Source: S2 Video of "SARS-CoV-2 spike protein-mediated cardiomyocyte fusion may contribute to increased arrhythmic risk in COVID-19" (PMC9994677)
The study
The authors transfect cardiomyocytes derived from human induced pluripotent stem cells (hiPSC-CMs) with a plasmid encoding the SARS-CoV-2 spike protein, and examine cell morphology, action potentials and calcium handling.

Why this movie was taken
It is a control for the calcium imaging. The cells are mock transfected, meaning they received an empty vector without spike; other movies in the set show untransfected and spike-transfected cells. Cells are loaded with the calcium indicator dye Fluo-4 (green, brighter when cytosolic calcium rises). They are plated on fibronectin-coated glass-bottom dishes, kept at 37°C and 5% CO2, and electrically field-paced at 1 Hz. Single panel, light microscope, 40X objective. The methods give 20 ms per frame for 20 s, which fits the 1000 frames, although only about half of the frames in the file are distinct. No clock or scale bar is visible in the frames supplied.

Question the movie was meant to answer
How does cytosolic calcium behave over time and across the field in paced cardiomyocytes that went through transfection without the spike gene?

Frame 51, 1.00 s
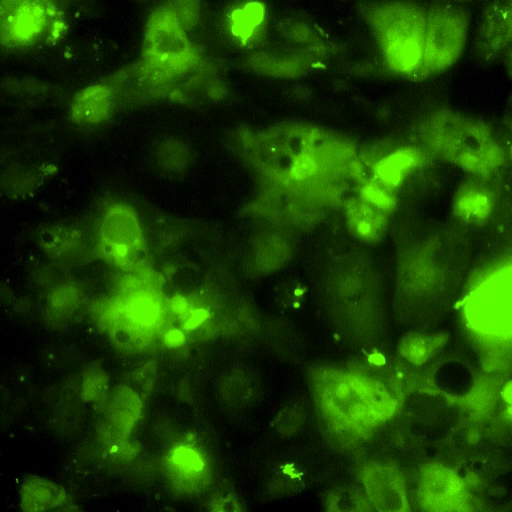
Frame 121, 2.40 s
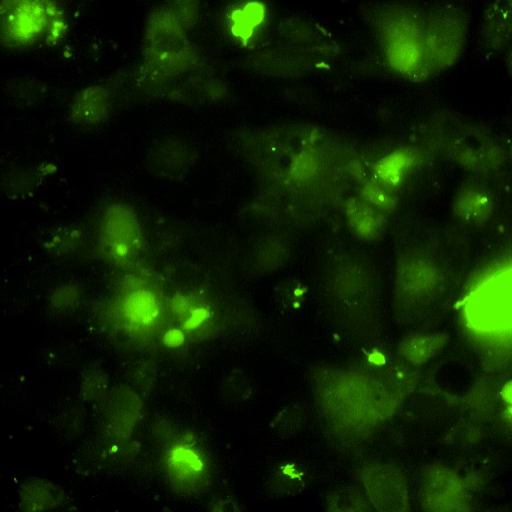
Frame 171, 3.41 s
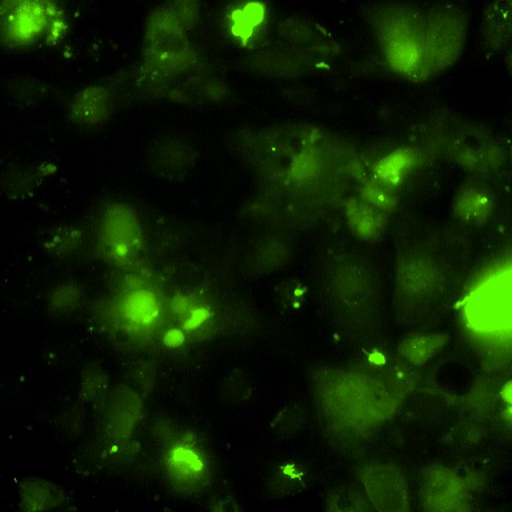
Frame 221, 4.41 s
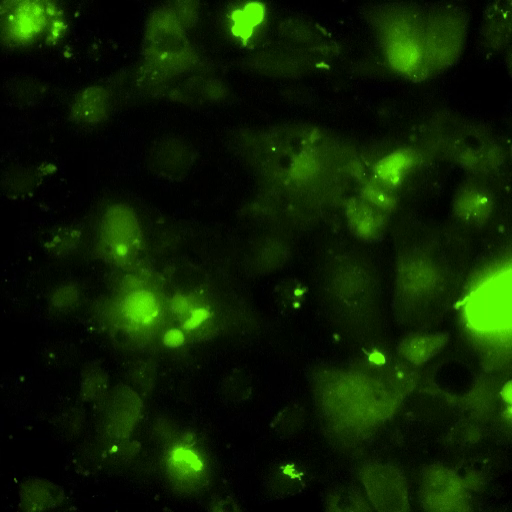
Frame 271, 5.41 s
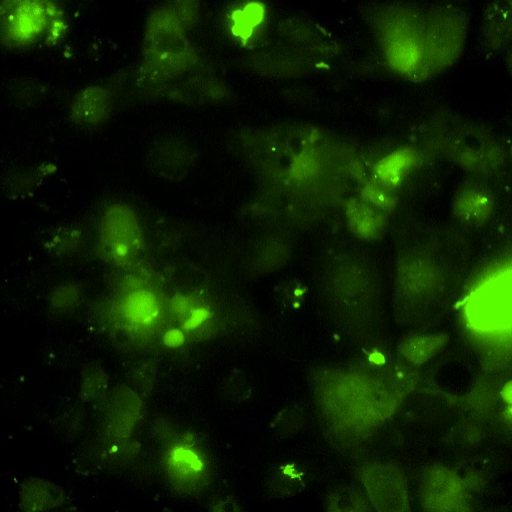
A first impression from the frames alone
Opposite-phase calcium alternans in neighbouring cells of a 1 Hz spike-free control. Seen: the broad cell is bright around its dark spot at 3.99, 8.00, 11.98, 15.99 and 20.00 s and only modestly raised at 2.85, 6.85, 10.84, 14.85 and 18.84 s; the notes followed every beat between these. The rounded cell does the reverse, and the late kymograph bands crossing it alternate wide and narrow. Adjacent cells stay steady. Known: alternans usually appears when calcium recycling cannot recover between beats, and good gap-junction coupling tends to even out voltage. Inference: weak coupling or cell-autonomous store or ryanodine-receptor recovery sets each cell's phase. 1 Hz is slow for alternans, although immature recycling could lower the threshold. It matters for the study because alternation cannot by itself be blamed on spike.

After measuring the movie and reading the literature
Nearby control heart cells alternate in opposite phase
In one spike-free control movie of human stem-cell-derived heart cells paced once a second, about a dozen cells or regions give big and small calcium beats in strict alternation, some big on even beats and some on odd beats, while other cells in the field beat steadily.

Heart cells can fall into alternans, in which a strong calcium release is followed by a weak one. No voltage, store, coupling or rate-change measurement exists for this movie, so why these cells do it is untested. That they do it is clear.

The first reader saw alternation in three cells of a spike-free control. With beats exactly one second apart, the broad cell gives amplitudes of 67, 123, 54, 107, 54, 105 and onward, with half-widths of 236 and 409 ms. The small cell shares its phase and the rounded cell opposes it. Clipping hides the early beats of both, but the rounded cell's rim alternates from the start. The field map holds 14 alternating regions, seven per phase, two of them weak. Ten cells measured singly all keep their phase on 17 of 17 beats, six one way and four the other. Five reference cells vary by 1 to 4%, although three are clipped. The sign flips sharply between one close pair; between rounded and broad cell the change is gradual, so contact is not shown.

The result that most opposes the reading concerns the broad cell. Its weak-beat light is mostly neighbour glow, and its own pattern is 6 to 17% of the strong one. It may be nearly skipping alternate beats. Five of the six cells tested this way plainly respond on every beat. An alternating stimulus polarity is disfavoured because reference cells rise together on odd and even beats and the untransfected movie shows nothing, but the setting is unknown. Movement was not measured.

Calcium before strong beats is lower beyond reference scatter in six of ten cells, and alternation deepens appreciably in two of eight. Both fit recovery limits or run-down without proving either. Weak coupling is a guess.

One cell in spike movie S3 also alternates. The untransfected movie has none, but one movie per condition cannot link alternation to transfection.

The paper captions this control consistent and rhythmic and scores area paced, sparks and tsunamis; no passage or figure examined shows alternation. The nearest opened paper reports drug-induced alternans in human stem-cell cardiomyocytes; others report it at fast pacing or as opposite-phase islands in poorly coupled rat sheets. What remains new is the cell-by-cell opposite phase at 1 Hz in a control. It warns that such alternation alone cannot be blamed on spike.

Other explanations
1. Broad cell captures every second stimulus and its weak signal is neighbour light: about 25% for this cell, under 5% for the field. For: on weak beats its interior exceeds the dark gap beside it by only 5-21 units (32-72 on strong beats), at +120 ms the lower part is no brighter than the gap, and its own pattern is only 6-17% of the strong one. Against: the residual is nonzero on 10/10 weak beats and rises on time; rim-minus-spot contrast is 9-23 on all of them, though stray light could add to that. 5 of 6 projected cells plainly respond on every beat.
2. Alternating stimulus polarity: about 7%. An IonOptix MyoPacer was used; that it can alternate polarity is recalled and the setting is not stated. Against: reference cells differ by 0-1 ms between odd and even beats, phases are not sorted along an axis on the map, S1 shows none. Limit: 40 ms sampling, and latency used interpolation. Alternating cells do shift 2-8 ms, partly expected from a common threshold.
3. Frame duplication or bleaching: under 2%. All cells share the same frames yet have opposite signs and steady references.
4. Saturation: cannot create the alternation in unclipped cells, but hides its early size in the small and rounded cells.
5. Movement or focus from contraction: about 5%. Motion was not measured. Duration alternates too and the signal fills cells.

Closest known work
Nearest opened: PMC11666346 (passages). Calcium and contraction alternans in hiPSC-CM sheets, also within single cells. Differs: needs isoproterenol with atmospheric CO2; 1.5 Hz or spontaneous beating; alternation in all five regions, and no opposite phase in the passages read.
PMC9061684 (opened, passages): field-stimulated hiPSC-CMs with calcium alternans, in 47% of control cells at 5 Hz. Differs: isolated cells, faster pacing, no neighbour phase.
PMC4829862 (opened, passages): opposite-phase islands in neonatal rat monolayers with reduced connexin43. Differs: action-potential alternans, multicellular islands, fast pacing.
PMC4290493 (opened, passages): calcium kinetics differ between adjacent mouse heart cells; cites Aistrup 2006 and Hammer 2014 on calcium alternans in intact heart. From memory, not opened: Aistrup describes cell-to-cell out-of-phase alternans.
PMC3877395, PMC5655020, PMC9855423, PMC10209431: abstracts seen only.
Left as new: opposite phases cell by cell, at 1 Hz, in hiPSC-CMs without a drug or mutation named by the paper.

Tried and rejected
Period-two maps in all paced movies; injected 10% alternation in S1 (detected 7/7); fine-structure projection and rim-minus-spot contrast against neighbour light (clear in 5 of 6 cells, marginal in the broad cell); odd/even latency against stimulus polarity; rims against clipping; image series of four fields for failure of inward calcium spread on weak beats (no clear central failure). Latency maps hint that the middle of the field rises 20-40 ms after top and bottom; with 40 ms sampling this was not pursued. A general claim that alternation deepens with time was narrowed: 2 of 8 cells rise by 0.10 or more.

